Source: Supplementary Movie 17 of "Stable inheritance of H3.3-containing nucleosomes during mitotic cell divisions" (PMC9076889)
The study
The authors label histones already present in living mouse embryonic stem (ES) cells, follow the label in single cells through the cell cycle, and compare wild-type cells with mutants in DNA replication proteins and histone chaperones.

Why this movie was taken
It shows Pole4-knockout mouse ES cells, which lack a subunit of the leading-strand DNA polymerase epsilon; other movies show wild-type cells and other mutants. Histone H3.3 carries a SNAP tag at its own gene. Cells were given SNAP-647-SiR dye for 30 min, washed, and cultured for at least 4 h before imaging, so the dye marks old (parental) H3.3, not newly made H3.3. Left panel, green: mAG-geminin, a cell cycle reporter, high in S and G2, low in late mitosis and G1. Right panel, magenta: dye-labelled H3.3. Each frame is a maximum projection of a spinning-disk z-series (3 µm steps, 21 µm depth). Per the methods, frames are 20 min apart, for up to 16 h; no clock is printed. Scale bar 10 µm.

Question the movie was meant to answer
What happens to the amount and distribution of old H3.3 as a cell without Pole4 goes through its cell cycle, with stages judged from geminin?

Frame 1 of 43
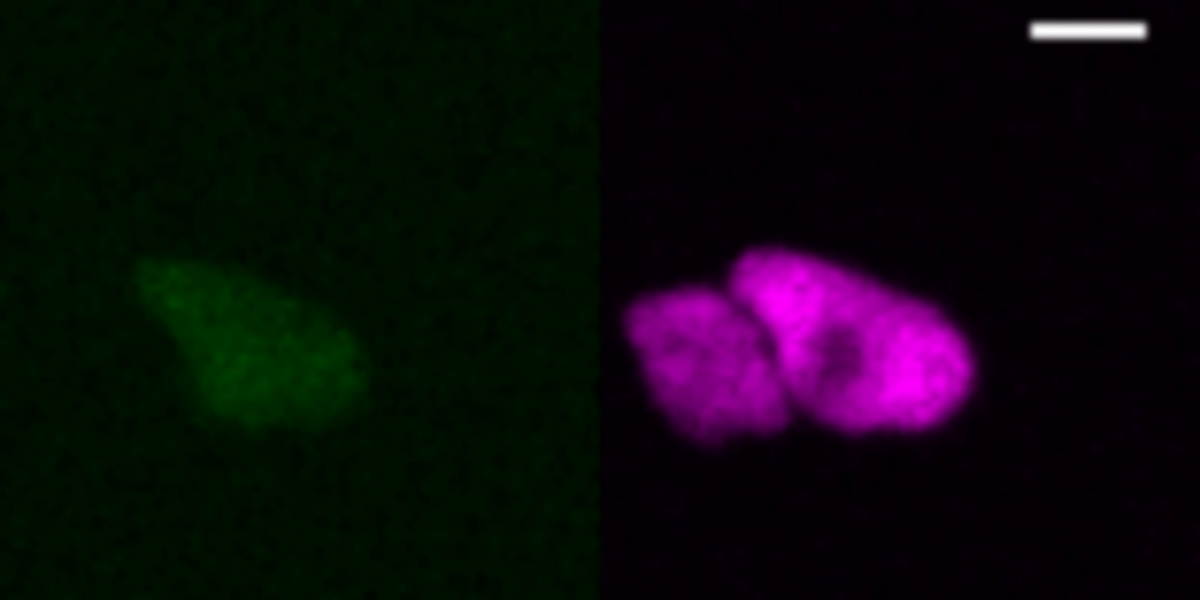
These mouse ES cells carry their DNA wrapped on nucleosomes, and the dye marks only H3.3 that already existed during the pulse. At each replication fork, parental histones are displaced ahead of the helicase and handed to the two daughter strands. From other work, Pole3-Pole4, subunits of polymerase epsilon, bind H3-H4 and help return old histones to the leading strand. Without Pole4, some old H3.3 might be lost during S phase, or might stay in the nucleus but be shared unevenly between strands. Total label can reveal loss, but at this resolution it cannot show which strand holds a histone. Mitosis should then divide whatever remains between daughters.

Two neighbouring interphase cells are now at different stages. The larger nucleus, about 23 µm long, has weak but clear geminin, so it has probably entered S phase. Its neighbour, partly overlapped by it, shows no geminin above background, which fits G1. Old H3.3 fills both nuclei and is sparse in a rounded area of the larger one, probably a nucleolus, so the label is behaving as chromatin. The larger nucleus is about half again as bright per area; perhaps the other cell has already divided since labelling and halved its share, though uneven labelling or nuclear thickness could also contribute.

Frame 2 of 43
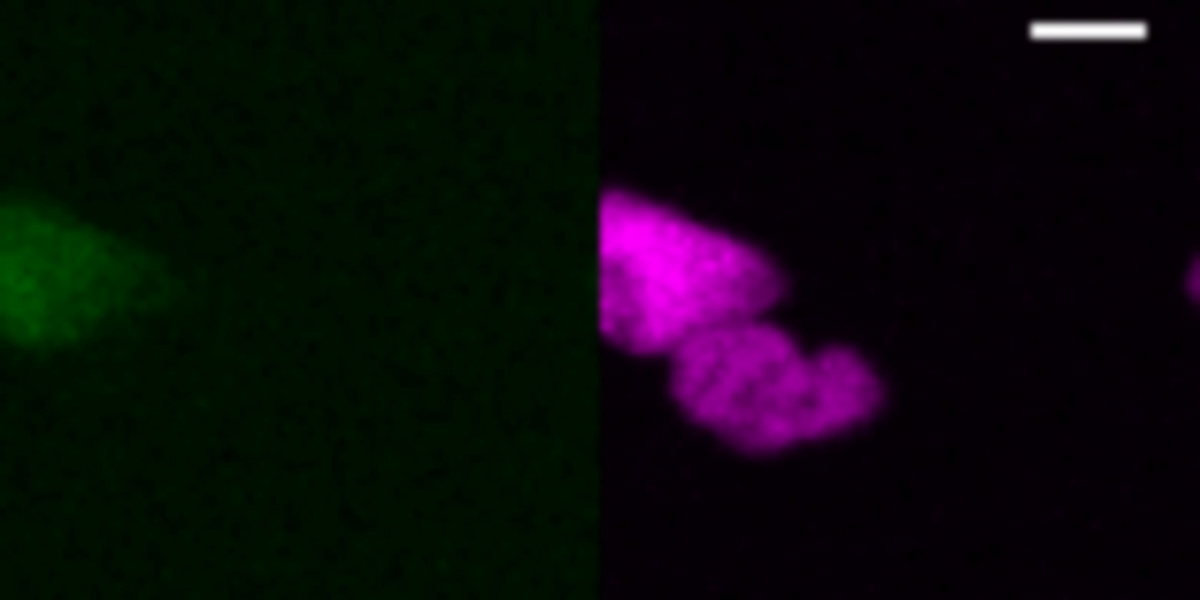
Neither cell has visibly changed cell-cycle stage, but the two have moved a long way relative to each other. The brighter nucleus still carries weak geminin, as expected if it remains in S phase. Its dimmer neighbour still shows none above background, so G1 remains the best reading. If identities are matched by label and geminin, the pair has swapped order in about 20 min, and the brighter cell did most of the travelling: it moved at least 17 µm past or over its partner, whose nucleus shifted only about 6 µm. Actomyosin-driven crawling is a likely cause. A shift of the field could add to the displacement, but would not explain the swapped order.

The dimmer nucleus now has a side lobe of similar H3.3 brightness. It could be one nucleus deformed by movement, or a second, overlapping G1 nucleus, possibly a sister; no condensed chromosomes suggest a division here. Its total projected label is about the same as before, which favours a single nucleus that was partly hidden. Old H3.3 still fills the chromatin, and because the S-phase nucleus is partly out of view, its total label cannot be compared with before.

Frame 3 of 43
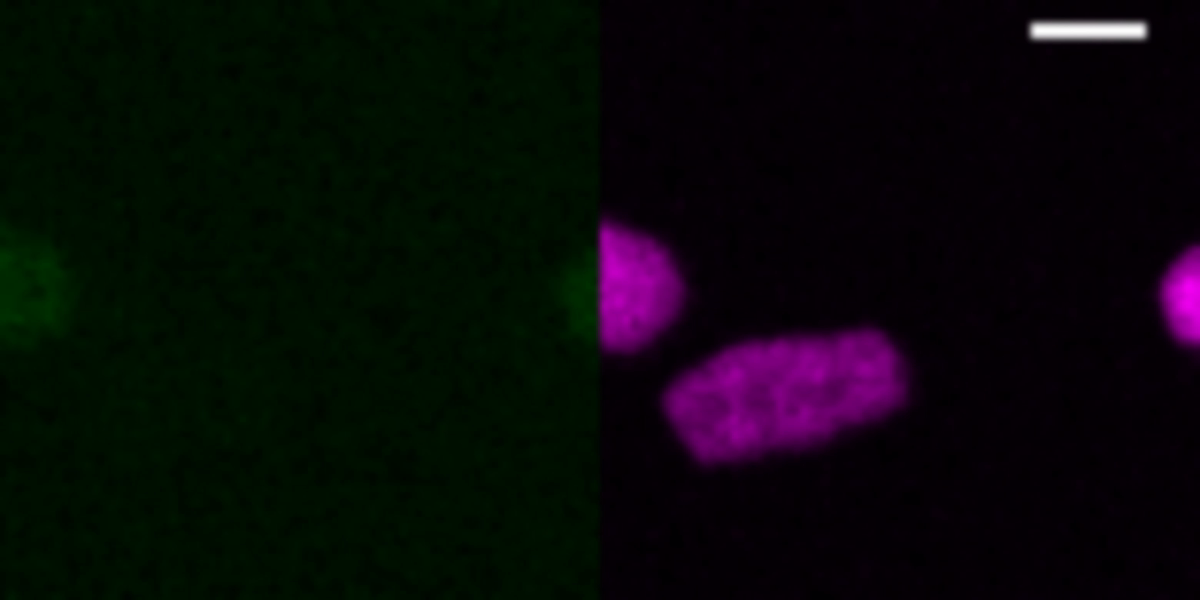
The geminin-negative cell has reshaped its nucleus without changing cell-cycle stage. The main body and side lobe now form one elongated nucleus, about 22 µm long and 10 µm wide, with no clear gap in the old H3.3. That favours one deformable nucleus over two overlapping sisters, though closely pressed sisters are not excluded. ES cell nuclei are known to be soft, so the cell probably stretched it as it spread or crawled and pulled on it through the cytoskeleton. Geminin is still at background, fitting G1.

Old H3.3 remains throughout the chromatin, with sparse patches that are probably nucleoli. With the whole nucleus exposed, its projected area is only slightly smaller than its neighbour's was at the start, yet its summed label is about half. Spreading over a larger area therefore does not explain its dimness. A halved share from an earlier division fits the number, although different H3.3 levels or dye uptake could give it too. The geminin-positive neighbour has moved mostly out of view, so its dimmer visible part is not evidence of histone loss. Another cell, entering opposite it, has bright old H3.3 and weak geminin, probably also S phase.

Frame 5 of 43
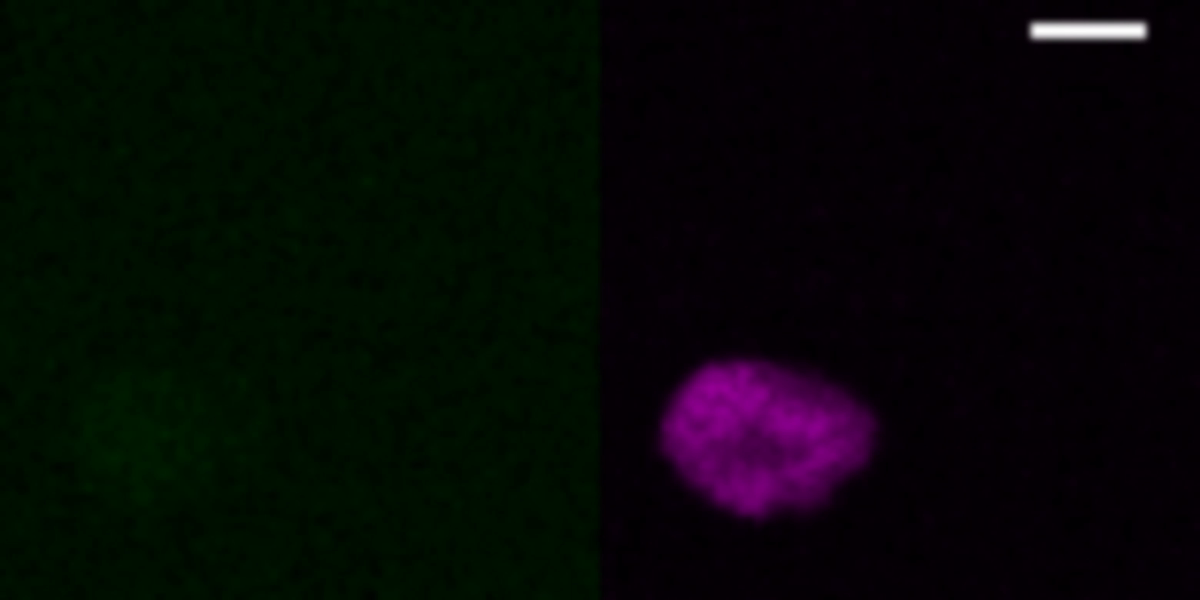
The remaining cell is probably crossing from G1 into S phase. Geminin, at background 40 min ago, is now barely but recognisably above it across the nucleus, with only a hint 20 min earlier. In somatic cells, the ubiquitin ligase APC/C-Cdh1 destroys geminin through G1 and is switched off by Emi1 near S-phase entry. Native geminin escapes this in mouse pluripotent cells and persists through G1 (PMC3083515), but this reporter started at background, so it is probably being cleared in G1 and is now starting to build up. The signal is so weak that a continued rise is needed to confirm this, and geminin does not show directly that forks are firing.

The nucleus has also relaxed from its stretched shape into a broad oval, about 18 by 14 µm, probably as cytoskeletal pull eased. It stays a single body, which further weakens the idea of overlapping sisters. Old H3.3 keeps similar brightness and spreads through the chromatin around a sparse central area, probably a nucleolus. This is a useful starting level, because any replication-linked loss without Pole4 should follow from here. Both neighbours have left view.

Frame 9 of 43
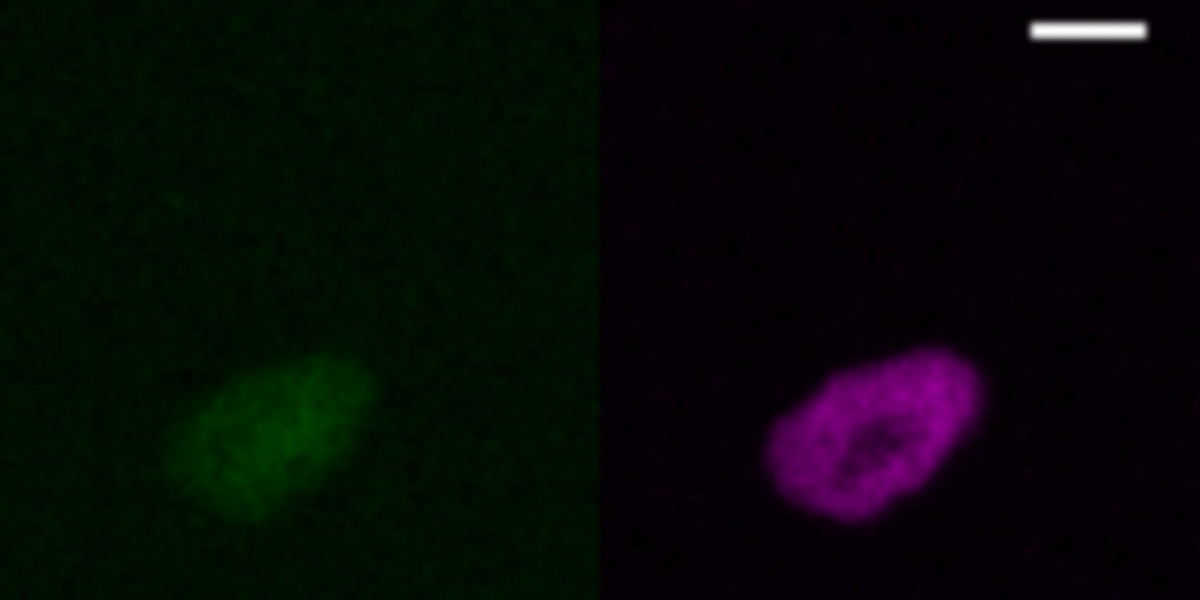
The cell has committed to S phase: geminin rises through each 20-min step and now clearly fills the nucleus, supporting the earlier tentative call. APC/C-Cdh1 has probably stayed off for at least 80 min, letting the reporter accumulate. Its steady build-up suggests that losing Pole4 does not block this switch, although geminin cannot show how fast forks are moving.

Old H3.3 remains at broadly similar brightness over a similar nuclear area, so no abrupt loss accompanies early S phase. A small decline could be hidden by changes in nuclear shape and by the maximum projection. The central H3.3-poor area is now sharper and elongated, probably a nucleolus or merged nucleoli turned into clearer view. Geminin is not similarly depleted there, as expected for a more soluble protein. The nucleus has lengthened again, to about 20 by 12 µm, and moved roughly 9 µm, so the cell probably keeps crawling as it begins replication.

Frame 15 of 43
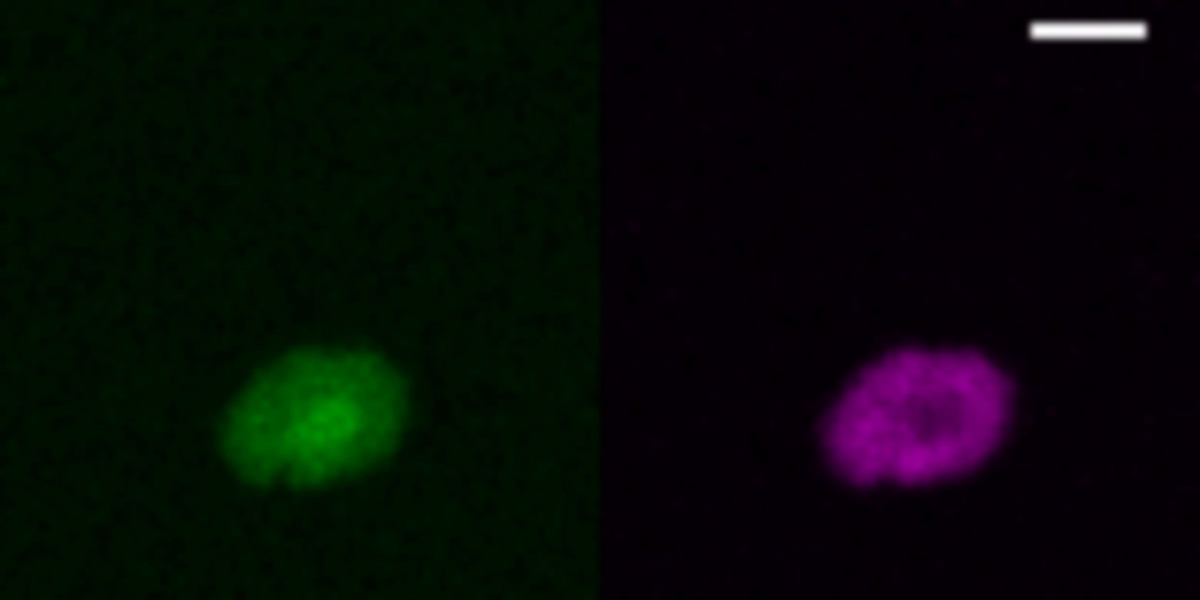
The cell is advancing through S phase while keeping most of its old H3.3. Geminin has continued to climb over these two hours and is now much brighter, so APC/C-Cdh1 has probably stayed off and the cell is likely in mid S phase, though geminin alone cannot place it exactly. The old H3.3 signal remains close to its earlier brightness, which argues against massive eviction without Pole4. Retained histones could still be shared unevenly between daughter strands. The projected nucleus is smaller, about 16 by 12 µm, perhaps from rounding into a thicker shape, so a modest loss cannot be excluded.

The H3.3-poor probable nucleolus persists, now rounder, and geminin is brightest over it. The soluble reporter may enter the nucleolus or be concentrated there, although a thicker nuclear centre could contribute. A side lobe bulged from the nucleus for about 20–40 min and was then reabsorbed, probably through transient cytoskeletal squeezing; the H3.3 stayed continuous, so this was not division.

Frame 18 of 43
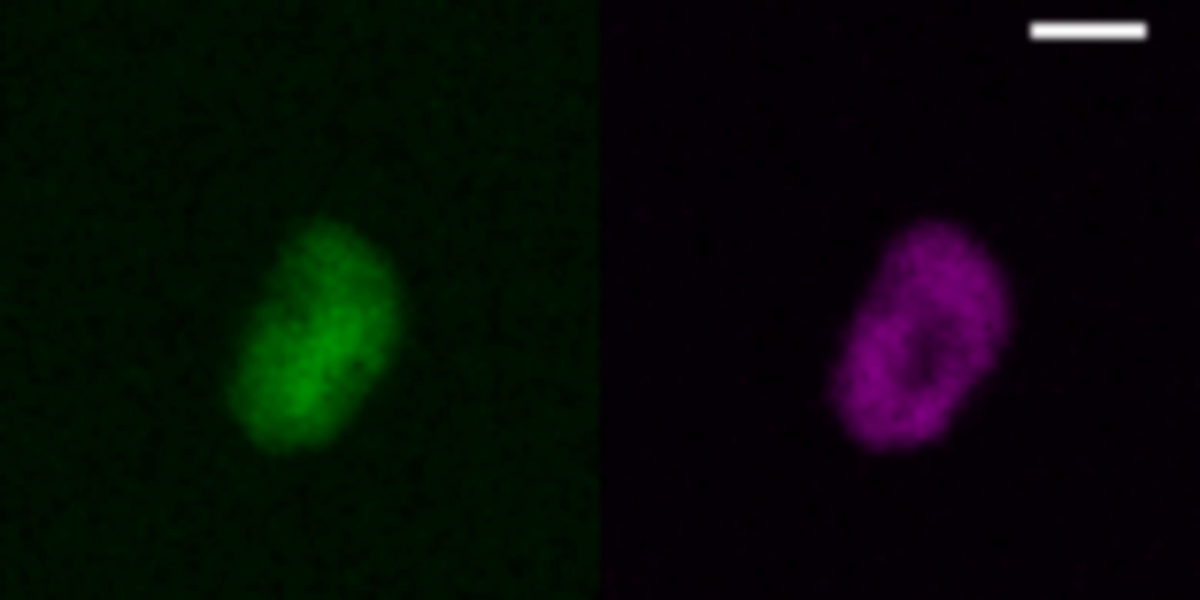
The cell is still in S phase or approaching G2, and it has spread its fixed pool of old H3.3 through a larger projected nucleus. The nucleus first rounded up with a shallow notch, then pushed out a tapered tip, which widened within 20 min into a smooth oval about 21 by 13 µm. The whole nucleus shifted about 7 µm toward the tip side, so the crawling cell probably pulled or squeezed its soft nucleus forward.

Old H3.3 is about 20% dimmer per area, but the projected area is roughly a third larger, and brightness summed over the nucleus has not fallen. Spreading can therefore explain the dimming without loss. A change this fast is more likely flattening than nuclear growth during replication. A maximum projection does not measure total label exactly, so a small loss without Pole4 could still be hidden. Geminin stays about as bright over this larger area, consistent with continued accumulation. The H3.3-poor probable nucleolus has elongated along with the nucleus, and no condensed chromosomes signal mitosis.

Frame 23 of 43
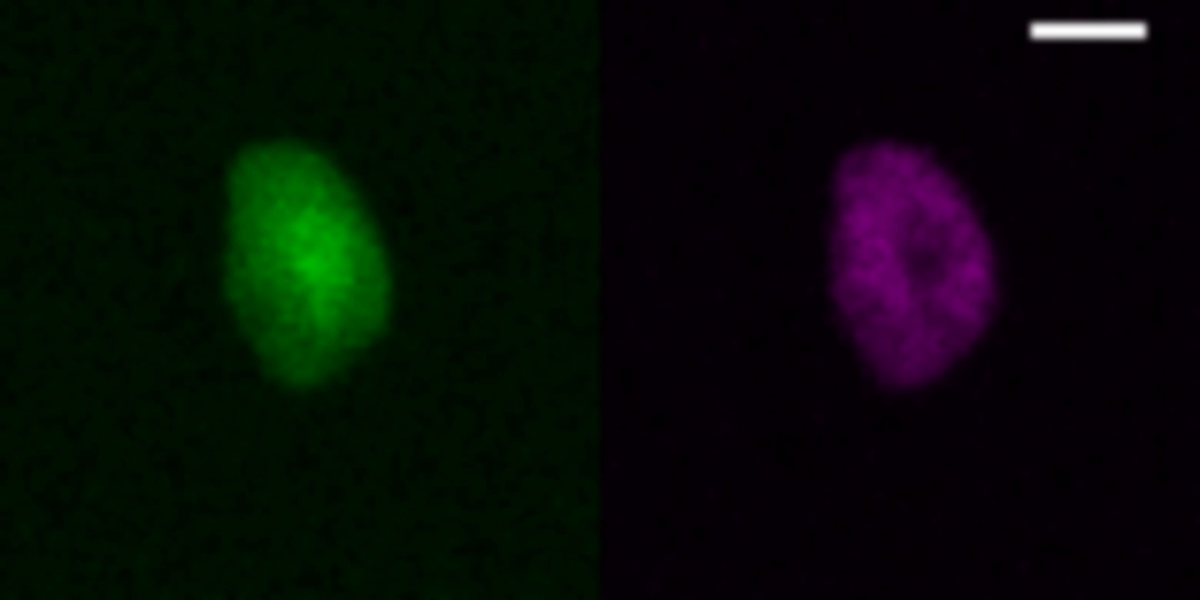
The cell is probably in late S phase or nearing G2, about 6 h after geminin first became detectable. Geminin is about a quarter brighter than 100 min ago over a slightly larger projected area, so APC/C-Cdh1 has probably stayed off. The absence of condensed chromosomes argues against mitotic entry.

Old H3.3 still fills the chromatin but is nearly 10% dimmer per area. The projected nucleus has enlarged by almost as much (to about 22 by 14 µm), so its summed label has changed by only a few percent; continued enlargement, as a nucleus does while it replicates, accounts for most of the dimming. The tapered end is fainter than the rest, but geminin is fainter there too, so that end is probably thin rather than stripped of old histone. Small losses from missing Pole4, ordinary H3.3 turnover or bleaching would be too slight to separate in this one cell.

A notch indented the nucleus and then smoothed out. In the last 20 min the nucleus moved about 5 µm and its long axis swung around, probably under cytoskeletal force. While notched, its brightest geminin lay beside the H3.3-poor probable nucleolus, which weakens the earlier suggestion of nucleolar enrichment.

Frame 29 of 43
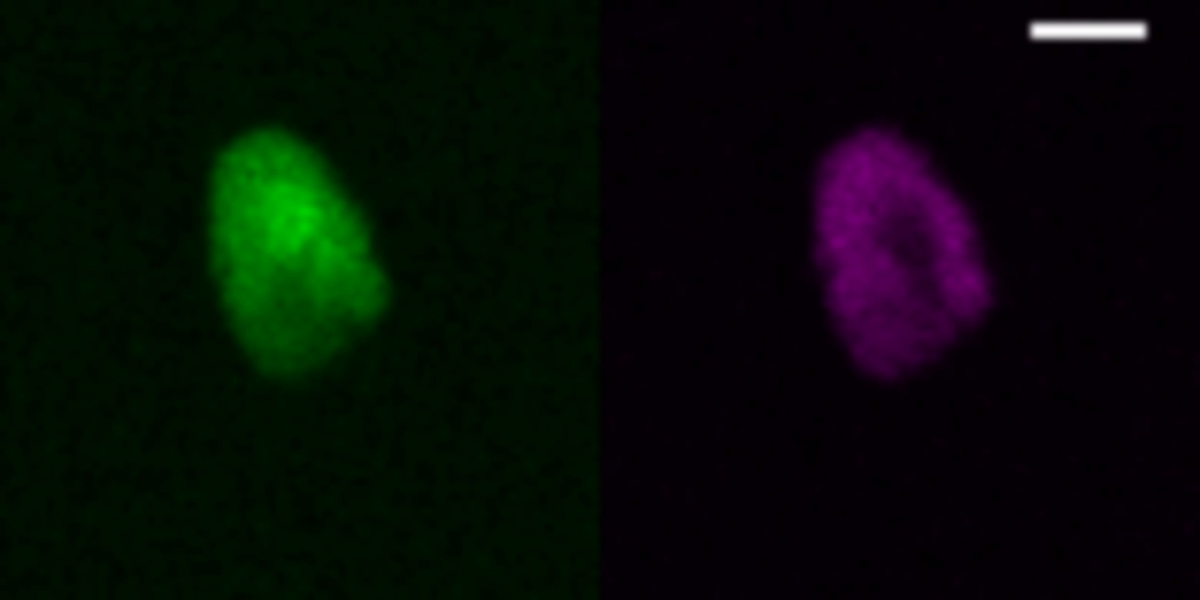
The cell is still in interphase, about 8 h after geminin first became detectable, and is probably in late S phase or G2. Geminin is about 15% brighter than two hours ago; a brief early dip came as the nucleus spread wider and was not a loss, because its summed signal kept rising. APC/C-Cdh1 has therefore probably stayed off. The chromatin shows no mitotic condensation.

Old H3.3 has hardly dimmed over these two hours, and its summed signal is within about 1% of the earlier level, which argues against steady, substantial loss without Pole4. The faint tapered end regained its H3.3 within an hour and has now faded again, each time together with geminin. A fixed loss of histone would not reverse, so that end is probably becoming thinner or tilting out of the well-captured planes. The H3.3-poor probable nucleolus is broader and longer, perhaps through nucleolar fusion or a change in tilt.

The nucleus barely travels, yet notches formed and smoothed out along one end, leaving a blunt side bulge. Cytoskeletal forces are probably kneading a soft nucleus in place. The brightest geminin shifts with these deformations, favouring local thickness over a fixed binding site.

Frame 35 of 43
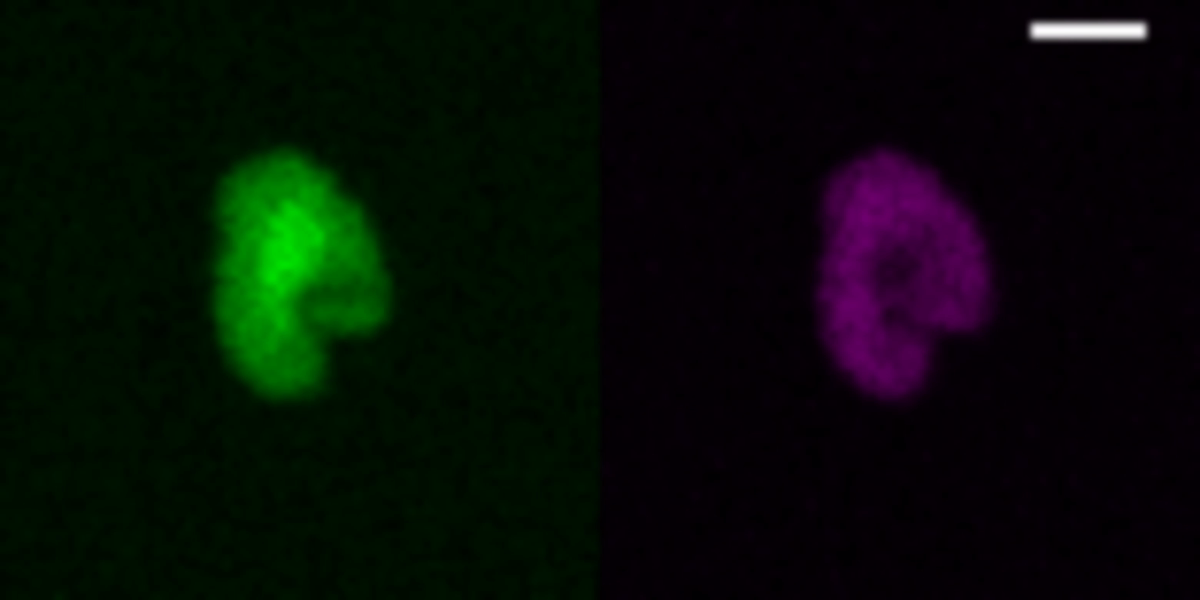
The cell is still in interphase about 10 h after geminin became detectable, most likely in late S phase or G2, and its nucleus is folding in on itself. A shallow notch persisted while the outline grew irregular, then deepened, mostly in the last 20–40 min, into a cleft that leaves the nucleus kidney-shaped. Both geminin and old H3.3 are weak in the cleft, so cytoplasm has probably pushed in there. The probable nucleolus differs, being poor in H3.3 but not in geminin. Cytoskeletal pressure may drive the fold; a centrosome indenting the envelope as mitosis nears is another possibility, but neither is labelled.

Geminin has climbed by about a fifth over these two hours after only a brief early dip, so APC/C-Cdh1 is probably still off. Old H3.3 is essentially as bright as before over the same projected area and evenly spread in the remaining chromatin, so loss is not detectable here. The chromatin shows no condensation and stays continuous around the cleft, so this is not division.

